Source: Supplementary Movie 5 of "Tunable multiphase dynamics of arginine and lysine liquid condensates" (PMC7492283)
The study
The authors make liquid droplets in a test-tube system, with no cells, by mixing positively charged poly-lysine (polyK) or poly-arginine (polyR) with negatively charged uridine nucleotides such as UTP, or poly-uridine RNA. They compare the two kinds of droplet and ask what happens when both polymers are present.

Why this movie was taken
It is one of a set testing whether the order of adding components matters. Droplets of polyR (50 residues, labelled with Dylight594, falsely coloured purple) and UTP are made first; polyK labelled with FITC (green) is then added. UTP is 15 mM here, the highest in a set that also used 1.5, 3 and 4 mM. The two colours are merged in one panel. Fluorescence imaging; the printed clock runs from 0 to 298 s, about 1 s per frame. Scale bar 20 µm.

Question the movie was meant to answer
What happens to existing polyR droplets, and where does polyK go over time, when polyK is added at this UTP concentration?

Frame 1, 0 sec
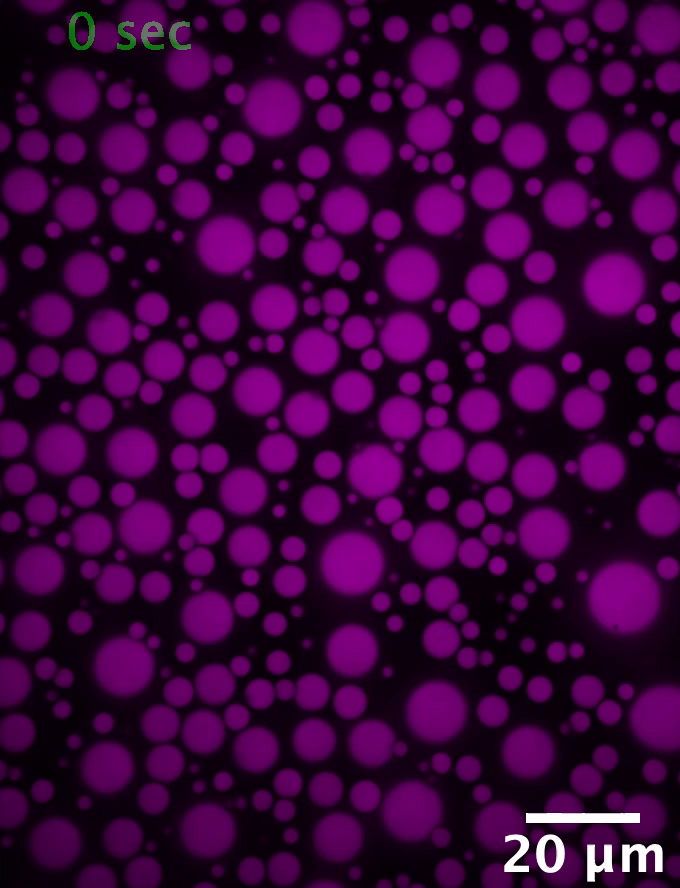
PolyR and UTP have condensed into liquid coacervate droplets, held together mainly by many weak attractions between arginine's positively charged guanidinium groups and the nucleotide's negatively charged triphosphate. Guanidinium can also hydrogen-bond and stack on the uracil ring, whereas lysine's amines rely mostly on charge; in other work arginine-rich proteins condense more readily than lysine-rich ones (PMC9705477), and lysine/RNA droplets are more dynamic than arginine/RNA ones (PMC6606616). Such droplets serve as simple models for membraneless compartments in cells, where proteins and RNA sort without a membrane.

This is polyR before polyK has visibly arrived. Its Dylight594 label is concentrated evenly through each droplet and nearly absent from the surrounding solution, so most labelled polyR has partitioned into the dense phase, with almost no internal compartments. Round outlines indicate that surface tension shapes the droplets, as expected of liquids, and the spread from about a micrometre to about 13 µm probably reflects earlier fusion and growth. No FITC signal is evident in or between droplets.

The test is what polyK does next. It could mix into the polyR phase, displace polyR, coat the droplets, or condense separately. At 15 mM, UTP may be plentiful enough for both polymers to condense rather than compete for it.

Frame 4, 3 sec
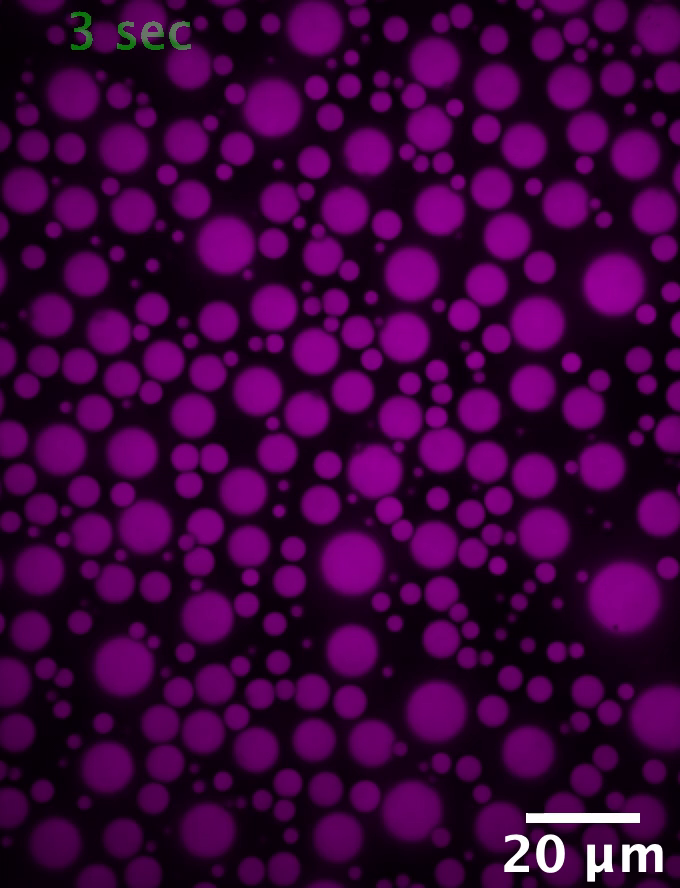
The polyR/UTP droplets did not visibly change over these 3 s. Each keeps its size, round outline, position and even Dylight594 label, with no FITC-polyK detectable in, on or between them. PolyK has therefore either not reached this field or is still too dilute to see, so this interval serves as a baseline for the unperturbed polyR phase.

The droplets stay in place, even the micrometre-sized ones that should jiggle by Brownian motion if freely suspended, so they have probably settled and stuck to the chamber surface. That would also explain why close neighbours, some apparently touching, do not merge: fusion needs the dense phases to meet, and pinned droplets rarely do. A thin film of solution between them, or different heights, could keep them apart too. Because the baseline is this still, later swelling, movement or loss of polyR can more confidently be linked to polyK's arrival.

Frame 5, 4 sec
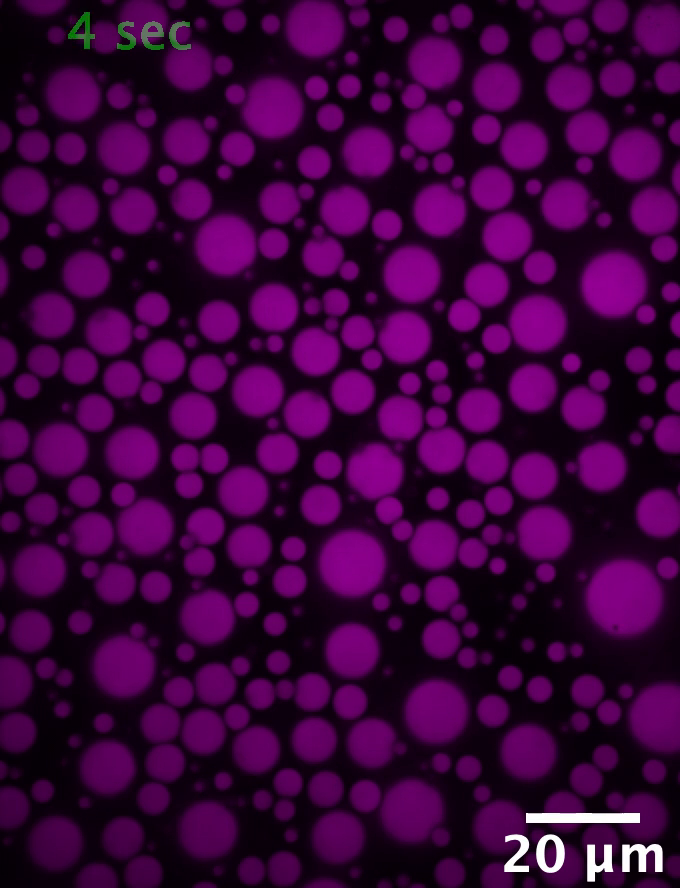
The droplets probably did not change in composition. The larger polyR droplets look about 5% wider, while many of the smallest fade without moving, most likely because the focal plane rose slightly in the chamber, perhaps disturbed by the polyK addition. Real swelling would mean roughly a sixth more volume in one second, and uptake on that scale should dilute the Dylight594 label, yet polyR stays within a few percent as bright and as even inside the large droplets. Transfer of polyR from small droplets to large ones (Ostwald ripening) would also be expected to take far longer.

If so, the large droplets bulge outward above their base, as beads that wet the surface poorly, while the smallest sit low beside them. Some large droplets now show slight dents next to small neighbours, yet nothing merges, which supports the earlier suggestion that different heights help keep them apart. FITC-polyK is still undetectable, so polyR has not visibly responded to it.

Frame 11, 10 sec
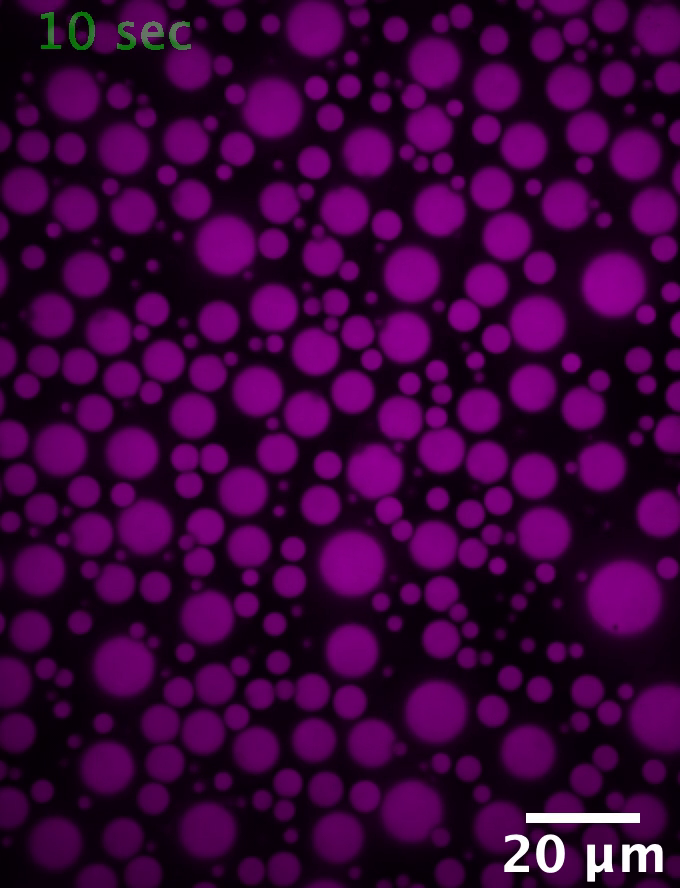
The polyR/UTP droplets did not visibly respond over these 6 s. Large droplets keep their width and even Dylight594 label, and their micrometre-sized neighbours persist in the same places, so polyR is neither leaking into solution nor passing detectably from small droplets to large ones. FITC-polyK is still not evident inside, around or between them.

This stillness supports the earlier reading that the apparent widening at 4 s was a shift in focus. Swelling driven by incoming polyK would probably have continued and come with FITC signal, whereas the outlines have only softened and sharpened slightly since then, as focus would make them do. Touching pairs still do not fuse, consistent with droplets pinned to the surface. PolyK has probably not yet reached this field in detectable amounts, since it must be carried by flow or diffuse from where it was added, so the polyR phase remains at its baseline.

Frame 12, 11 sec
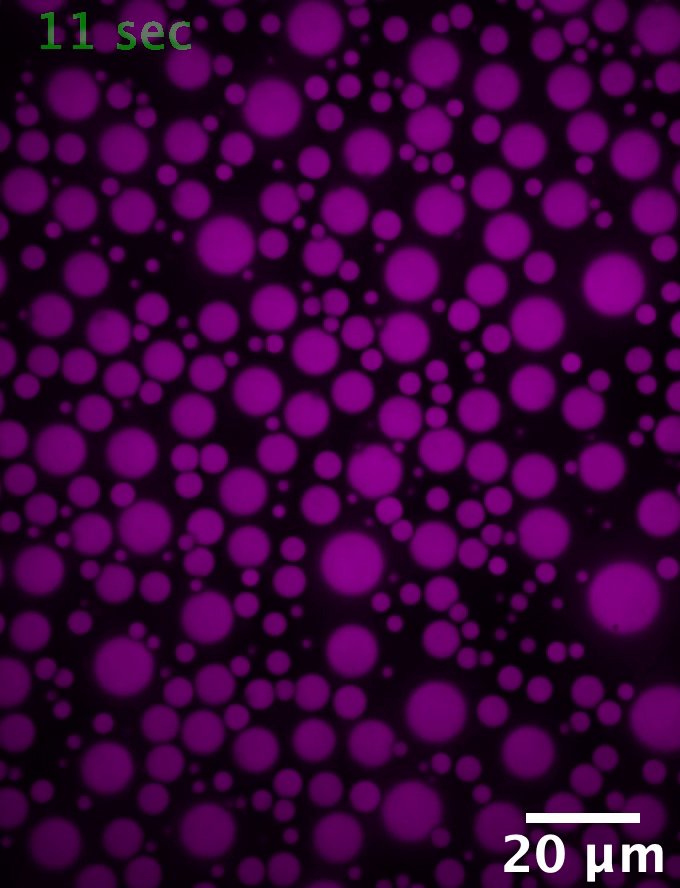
The polyR/UTP droplets again show no visible response, and FITC-polyK is still undetectable in, on or between them. The micrometre-sized droplets look slightly crisper and a few very faint ones become easier to see in their old positions, while the largest look marginally narrower. This is the 4 s change in reverse, as expected if the focal plane dropped back toward the surface. Swelling by polyK uptake would not undo itself within a second, and new condensation of polyR would not make large droplets shrink in step while their Dylight594 label stays equally bright, so the reversal strengthens the focus explanation.

The smallest droplets therefore persist rather than dissolving, which argues against any detectable ripening or loss of UTP from the polyR phase so far. Touching neighbours still do not fuse. The baseline continues, with polyK probably still on its way to this field or too dilute to see.

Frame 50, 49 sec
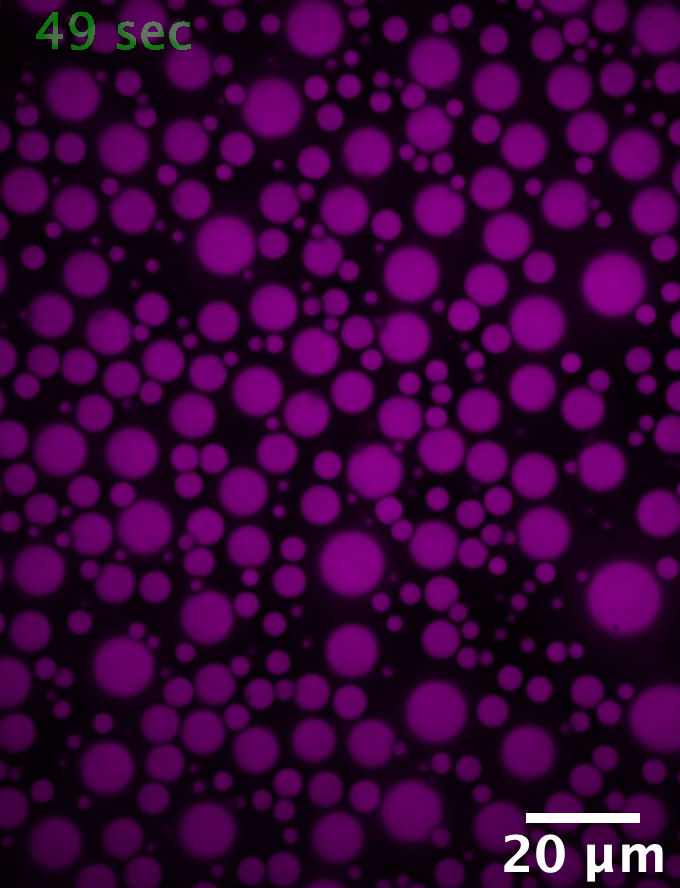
The polyR/UTP phase stays at its baseline, while one droplet shows that not every droplet is fixed in place. Early in this interval, a droplet about 4 µm across shifted roughly 3 µm past its smaller neighbours, keeping its size and Dylight594 label, while those around it stayed put. It probably came loose from a weak hold on the surface and was carried by Brownian motion or a local current. My earlier idea that the droplets are generally pinned therefore needs softening: most are held, but at least one was only weakly attached or free.

Elsewhere, polyR droplets neither fuse, shrink nor grow detectably over 38 s, and micrometre-sized ones persist, so ripening is negligible on this timescale. FITC-polyK remains undetectable in, on or between them. Diffusion alone would probably carry such a short polymer only about 100 µm in this time, so a distant addition point could explain the delay.

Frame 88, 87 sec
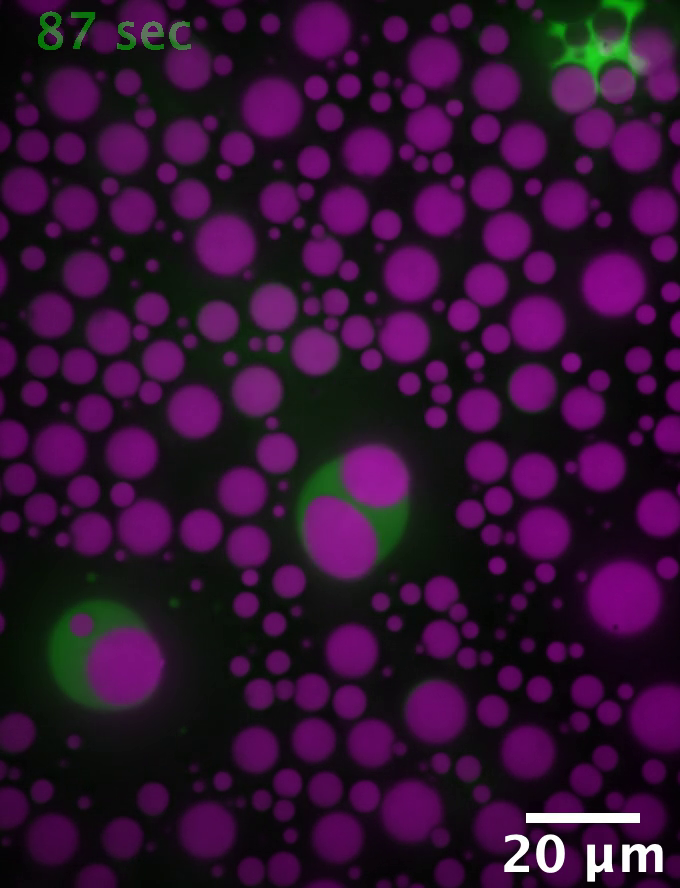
PolyK has arrived and condensed into its own liquid phase, presumably with UTP, which captures polyR droplets without mixing with them. An out-of-focus FITC haze spread over the field from about 60 s. At 76 s polyK touched down in the lower left as a bright network filling the gaps between at least five polyR droplets. Within about four seconds it rounded into a droplet about 20 µm across, its polyR drawn together and mostly fused into one core, with a small polyR droplet still separate. A second network at 84 s became, by 87 s, a polyK droplet holding two polyR cores. The boundaries stay sharp, so two immiscible dense phases coexist, as 15 mM UTP could permit. PolyR sits at the polyK rim, suggesting incomplete engulfment.

The haze before each landing suggests that the large droplets formed elsewhere and settled here, rather than growing in place, so diffusion of free polymer was not the main delivery route I suggested. Near the top edge, polyK is again at the network stage.

Wetting of many polyR droplets at once, followed by rounding, explains how polyK gathers polyR: as surface tension shrinks the network, it pulls the captured droplets into contact. Some polyR neighbours also fused outside polyK, one pair caught mid-merger at 74 s and others within seconds of the first landing, perhaps because polyK or the flow loosened or pushed them.

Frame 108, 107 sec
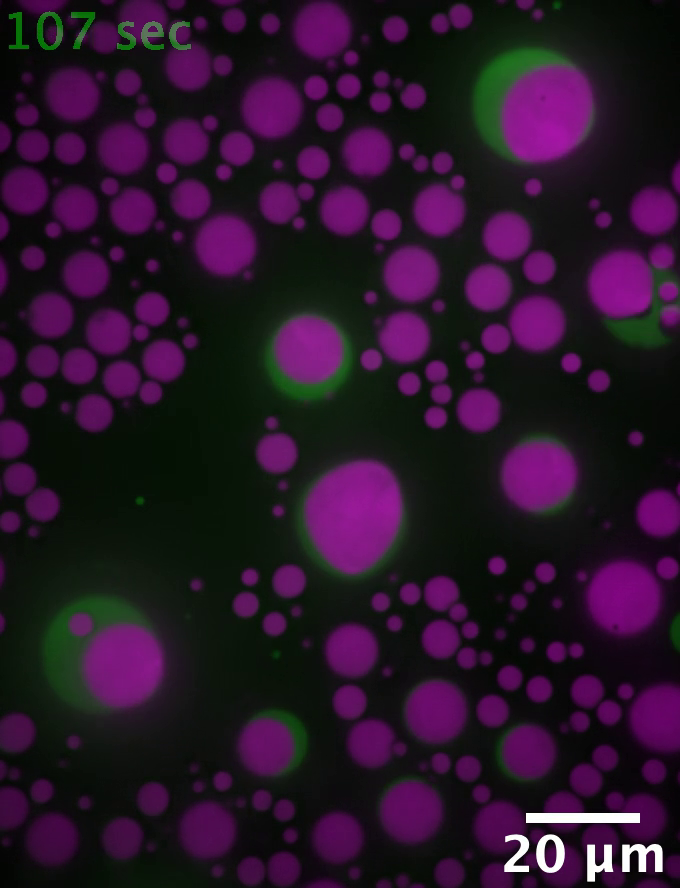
More polyK droplets are landing and gathering polyR, whose captured droplets fuse into one core within seconds. In the upper middle, FITC haze lay over several polyR droplets at 87 s; by 90 s polyK enclosed two of them, and by 94 s one core remained. This supports delivery from above. The top-edge polyK network likewise rounded up and its polyR merged by 94 s, as did the pair in the central droplet. Right of centre, polyK seized a polyR group between 102 and 104 s and by 107 s held a single thinly coated core about 13 µm across. PolyK probably pulls polyR together by capillarity and lowers the barrier to contact. It remains a cap or thin rim, so the phases still do not mix.

Two-phase droplets also join one another. At 102 s bright polyK landed on the polyR cluster just above the lower-left group; at 103 s its polyR was fusing, and at 104 s it was gone, while the lower-left droplet had gained a bright FITC crescent on that side and more Dylight594 signal. Its core had widened from about 14.1 to 14.7 µm by 107 s, so polyR probably entered too, some above the focal plane. The FITC then evened out in a few seconds, showing that polyK is a mixing liquid.

Fusion needs contact: the small polyR droplet in the lower-left group stays separate. The central core's lasting egg shape suggests surface pinning. Fading FITC in older polyK could reflect bleaching or dilution.

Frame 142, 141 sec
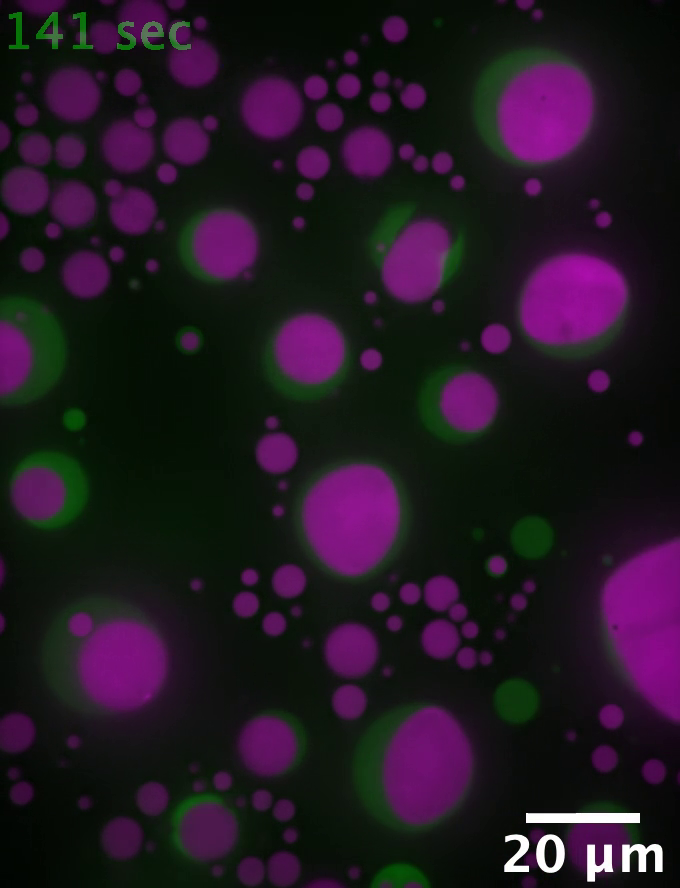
PolyK keeps landing and converting the separate polyR droplets into two-phase droplets, each usually with one polyR core under a polyK cap. Over the left cluster, FITC haze at 113 s gave way by 115 s to a polyK droplet holding one core, where about ten polyR droplets had been. In the lower middle, a polyR group enclosed by 116 s had become one egg-shaped core by 122 s. In the middle, polyK enclosed at least five polyR droplets at 130 s, and within a few seconds they had fused. Such quick merging shows that polyR stays liquid inside polyK.

The two-phase droplets also combine. The left one was swept at 128 s into polyK that had just landed beside the left edge, and their cores fused within seconds. On the right, a thinly coated core joined a newly enclosed neighbour at 126 s, held two cores until they fused at 129 s, then moved into a still larger polyR body at the right edge. PolyR missing from cleared areas has therefore often been drawn into a neighbouring two-phase droplet.

PolyK droplets without polyR now lie in cleared areas, so polyK, probably with UTP, can condense independently. One beside the left edge joined newly landed polyK that had captured polyR by 140 s. Boundaries remain sharp, caps persist even as their FITC fades, and bare polyR droplets keep their size, so polyK is neither visibly dissolving polyR nor mixing with it.

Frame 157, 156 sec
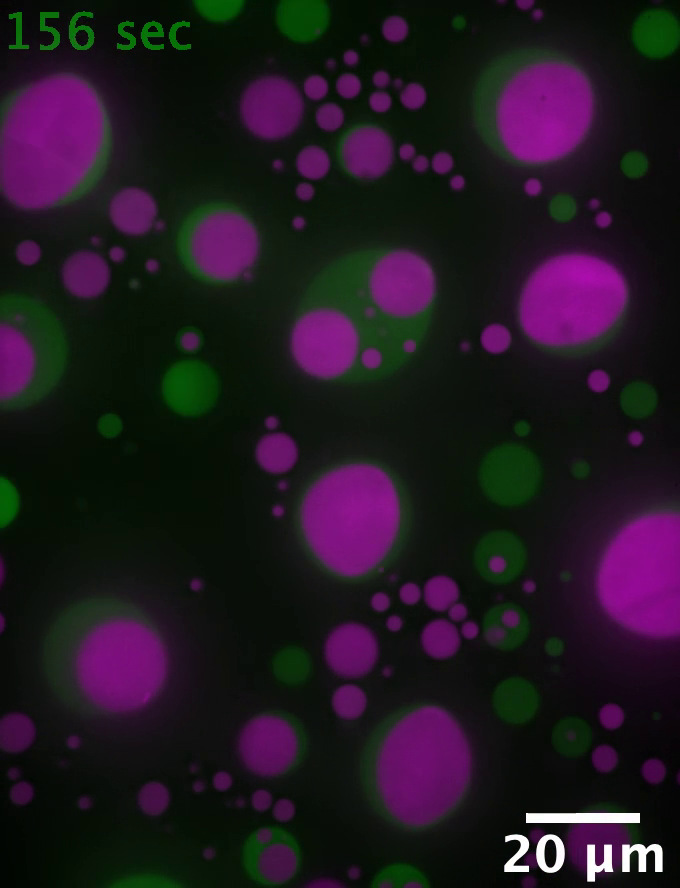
Newly landed polyK keeps sweeping up polyR, and the merging comes in two steps: polyK phases join first, and polyR cores fuse only when they touch. At the upper left, polyK had enclosed several polyR droplets by 148 s and held two separate cores from 151 to 154 s, then one large core with a thin rim at 156 s. In the upper middle, two-phase droplets had apparently joined by 144 s into one polyK body, yet two cores sit at its opposite ends 12 s later, perhaps held by the surface or by the polyK between them. The lower-left satellite polyR finally disappeared by 154 s, probably by joining its core.

PolyK is liquid too. Two droplets right of centre apparently became one by 151 s, and another left of centre gained size and FITC, with a gradient at 154 s largely evening out by 156 s. This suggests brighter, fresh polyK mixing in. PolyK-only droplets also engulf small polyR neighbours intact, so the two polymers remain immiscible.

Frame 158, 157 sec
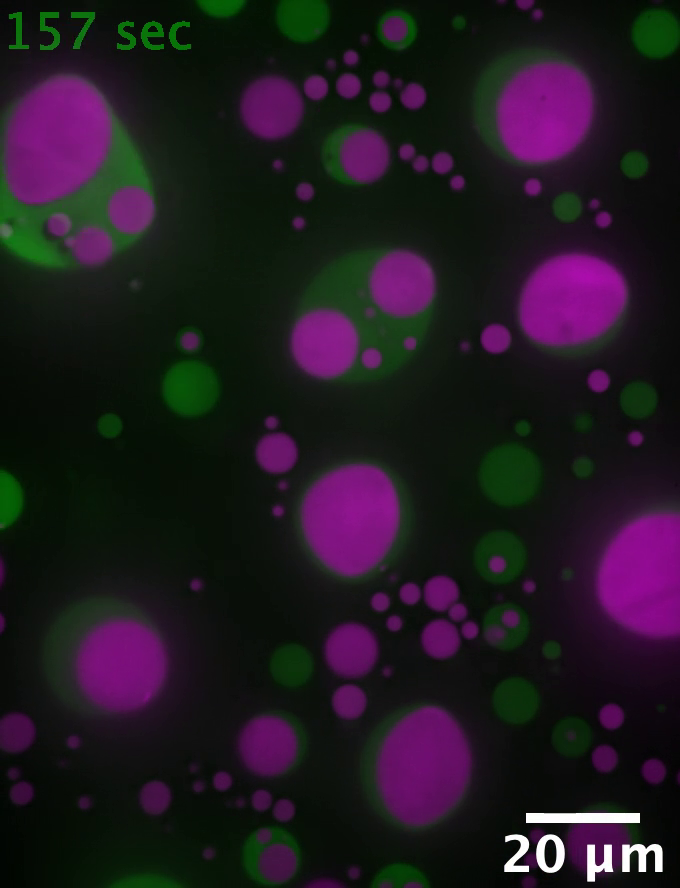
A rapid polyK merger has swept the upper left within about a second, and it is caught before the droplet can round up. The large core's thin polyK rim is now a broad teardrop holding that core plus three smaller, still separate polyR droplets. FITC is brightest along its lower-left edge, so fresh polyK probably joined there and has not yet mixed through. One enclosed polyR droplet kept its place and forms a corner, probably because it is stuck to the surface, while others seem to have been pulled toward the core. The dark voids beside small polyR probably reflect movement between the two color exposures, so the pale overlap is not evidence of mixing.

The adjacent two-phase droplet and the one at the left edge also vanished. Their polyK may have joined, but the large core has not widened, so their polyR's fate is unclear.

Fresh polyK also enclosed a polyR droplet near the top edge and enlarged a nearby cap, whose two closest polyR neighbours disappeared. The central two-core droplet is unchanged.

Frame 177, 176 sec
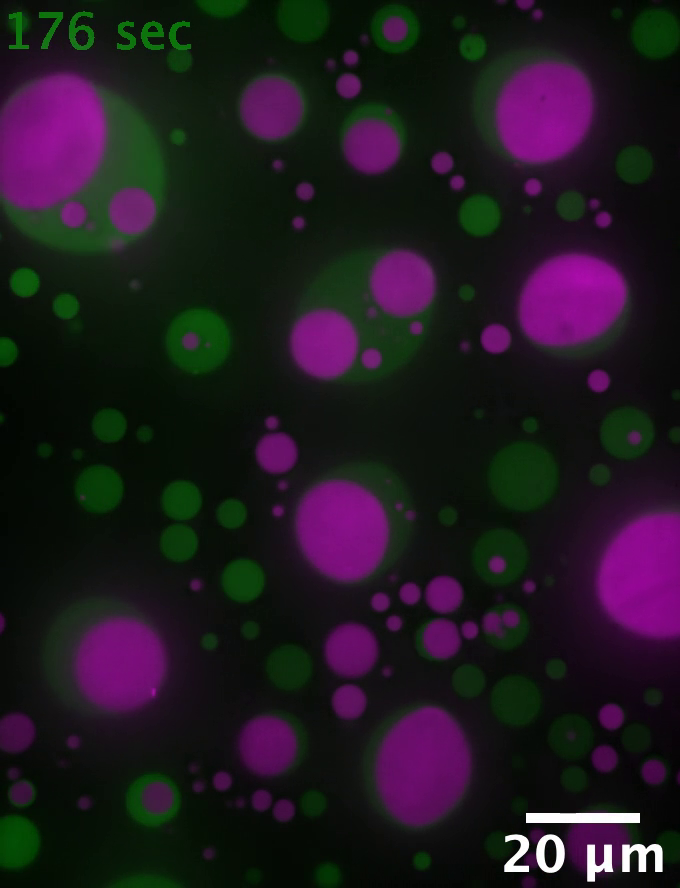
The system is settling into stable two-phase droplets while smaller polyK droplets keep arriving. In the upper left, surface tension rounds the teardrop by about 163 s, and its FITC gradient evens out over roughly 10 s, supporting mixing of fresh polyK. The core and two enclosed polyR droplets remain distinct, while the lowest one dwindles from view, perhaps by fusing or moving out of focus.

Left of centre, a polyK droplet lands beside another at about 165 s, and by 167 s they have merged around a small polyR droplet that keeps its place. The combined volume looks roughly conserved, as in simple liquid coalescence. Near the top, polyK captures several polyR neighbours of a two-phase droplet at 169-170 s, and its core shifts as they vanish.

The central egg-shaped core gives way on one side between about 159 and 163 s: its blunt upper corner draws back, it shifts about 2 µm, and a wider polyK cap fills the space. It stays oval, about 10% shorter across than along, so one hold on the surface probably released while others remained. The two-core droplet still has not fused its cores. Later arrivals are mostly small, probably because small droplets settle more slowly.

